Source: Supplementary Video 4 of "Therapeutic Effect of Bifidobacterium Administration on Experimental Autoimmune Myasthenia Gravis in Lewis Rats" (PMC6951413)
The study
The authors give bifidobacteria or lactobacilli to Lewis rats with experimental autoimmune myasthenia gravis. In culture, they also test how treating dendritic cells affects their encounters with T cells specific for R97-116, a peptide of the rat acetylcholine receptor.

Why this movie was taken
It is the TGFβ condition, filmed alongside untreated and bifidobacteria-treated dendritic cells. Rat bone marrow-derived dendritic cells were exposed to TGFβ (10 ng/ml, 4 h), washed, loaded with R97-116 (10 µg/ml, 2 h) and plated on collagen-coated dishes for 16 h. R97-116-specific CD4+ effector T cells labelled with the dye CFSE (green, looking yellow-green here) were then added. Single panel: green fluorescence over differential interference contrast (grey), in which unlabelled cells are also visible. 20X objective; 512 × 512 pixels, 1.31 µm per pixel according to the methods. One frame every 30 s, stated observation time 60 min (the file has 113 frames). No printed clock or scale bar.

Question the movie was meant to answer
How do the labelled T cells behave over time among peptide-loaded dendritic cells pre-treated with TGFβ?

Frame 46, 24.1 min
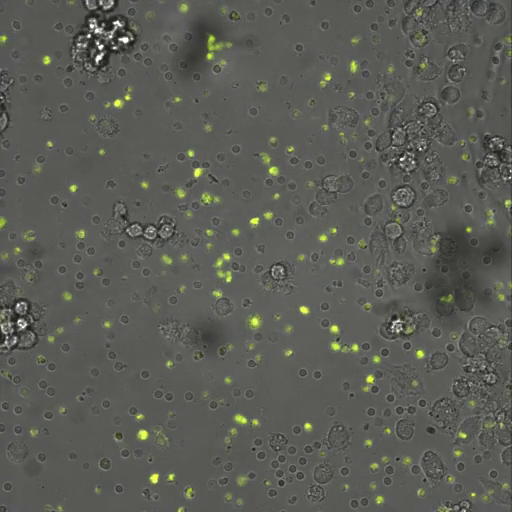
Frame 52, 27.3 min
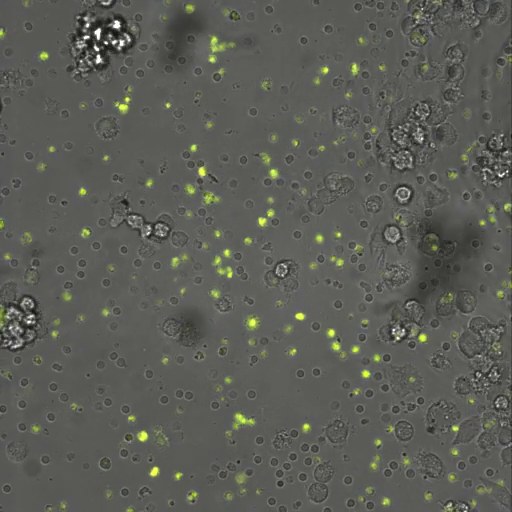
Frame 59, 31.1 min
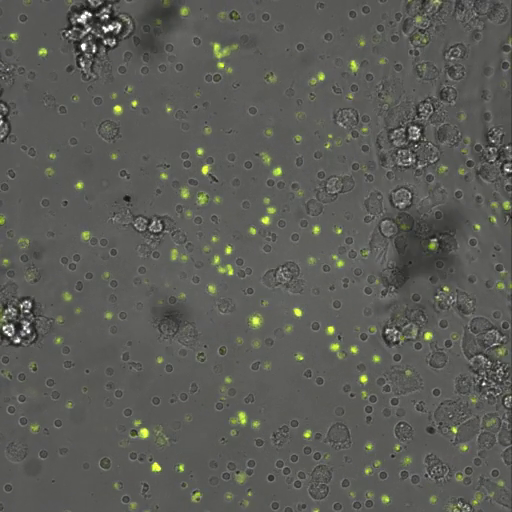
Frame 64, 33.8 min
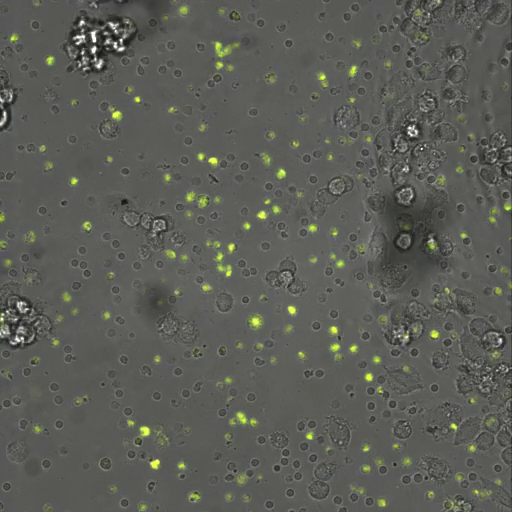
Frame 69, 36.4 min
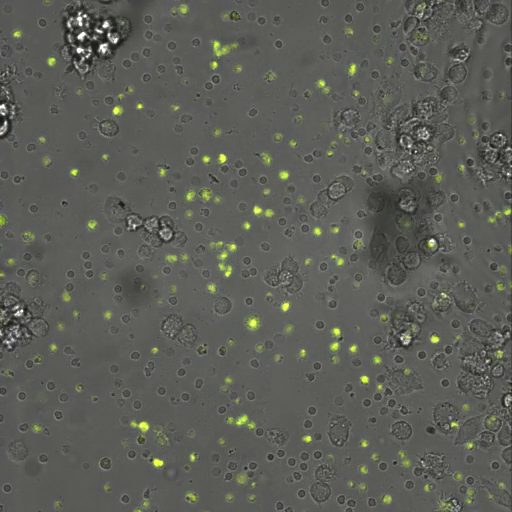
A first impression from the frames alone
One large cell appears to hold two T cells taken up about 6-10 min apart. Seen: two T cells dimmed separately, the first by about 9 min and the second after 15 min. Both remnants lie in one rounded outline at about 27 min, merge into one compact spot after 30 min and persist through later unfolding. Inference: uptake may be concentrated in a few highly phagocytic cells, and the merging may be phagosome clustering or fusion. If so, a small subset, possibly macrophage-like, removes antigen-specific T cells while most large cells do not.

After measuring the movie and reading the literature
Two T cells dim in one large cell
Two dye-labelled T cells on what looks like one large spread cell lose most of their glow about eight minutes apart, and their remains sit together as that cell rounds up; ten such losses were counted at nine sites in this field, so one double is no more than chance would give.

The tests that would decide this, depth imaging and markers for membrane, pH, death and lineage, cannot be run on this movie. The chance test on clustering came out against the first reader's wider claim.

The event is in the flattened cells at the right, at about x 430, y 245. Two bright T cells lie on what looks like one large spread cell. The upper falls from about 6,600 to 2,500 units between frames 11 and 19. The lower stays near 6,100 until frame 29 and is about 2,250 by frame 35. The losses are 7.5-8 minutes apart. They are steps, not bleaching: 45 long-tracked bright cells end at a median 1.05 of their start.

By frames 50-57 both residues lie in one outline; at frame 58 the host becomes compact and refractile and the green forms one peak. Summed green stays at roughly 4,000-5,700. A single rounded cell carries green and granules to the end, and two peaks are briefly separable again at frames 101-105. The 'merge' is best read as packing; fusion is not shown.

The plain explanation is successive engulfment of two T cells, perhaps dying, by one cell. Internalisation is inferred, and frames 29-46 can also be read as two overlapping hosts.

A step-loss detector gave 14 hits in this movie; by eye ten look like uptake, at nine sites. It recovered 18 of 25 artificial dimmings, so some losses are missed. These ten have more large-cell texture around them than 217 other labelled tracks (p = 2e-5), which shows nearness, not entry. If ten losses fell at random among 25-80 large cells, at least one double has probability 0.44-0.87. A neighbouring cell is a doubtful second double; two or more would have probability 0.08-0.47. No specialised subset is shown, and none is excluded.

Videos 2 and 3 gave no clear case, with lower detection (13/25, 11/25), different optics and one field each. No TGFβ effect can be claimed.

The source paper analyses motility only. Successive engulfment by single macrophages is already filmed in flies (PMC7612538), and dendritic cells are known to ingest apoptotic T cells (PMC3499560). This is an unreported but ordinary instance. As a caution (inference), some tracked T cells may be inside other cells.

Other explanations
1. Two overlapping hosts, each with one T cell, later superposed, about 25-30%: two textures in frames 29-46; against, one outline from frame 81. 2. T cells die while attached outside and leak dye, about 15%: gives a fast drop too; texture enrichment shows nearness to large cells, not entry; against, remnants lie within the outline and stay with it. 3. Defocus, bleaching or the drifting shadow, under 5%: the shadow reaches the site after both drops. 4. Phagosome fusion: untested; two peaks reappear at frames 101-105, favouring packing. 5. A few specialised hosts: not excluded. A neighbour at about (398, 220) also shows two green bodies in one outline at frames 50-52, but the second was already dim at frame 11 and lies apart at frames 44-46. If it counts as a double, two or more doubles have chance probability 0.08-0.47, still no clear excess.

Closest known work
Nearest opened: PMC7612538, live imaging in Drosophila: one macrophage engulfs several corpses in succession, uptake takes about 5-7 min, and burden is uneven. Same: sequential uptake over minutes. Differs: reporters prove death and acidification; fly macrophages in vivo. Also opened: PMC3499560, mouse dendritic cells engulf apoptotic CD4 T cells and become inhibitory; apoptosis was induced first and uptake order was not filmed. Abstract only: PMC9862770, serial bead uptake by single macrophages; PMC12491150, apoptotic splenocyte uptake by bone-marrow macrophages and dendritic cells. Left as new: one unreported example in a rat bone-marrow culture with peptide-specific T cells.

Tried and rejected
A second candidate site near (405, 330): a bright T cell dims by frame 45 beside an older dim remnant, but in neighbouring cells and at other times. Tracks of A and B collapse onto one peak from about frame 43, so later values are a whole-cell sum. The reference track in a check jumped on and off its cell and was not used. Two scripts failed and were rerun. Of 14 hits in Video 4, four were not counted: two already-dim cells at frame 6 and two near the right edge. A green-to-host offset test (mean 2.2 pixels) is circular, because the host window was centred on the green, so it is not used as evidence.

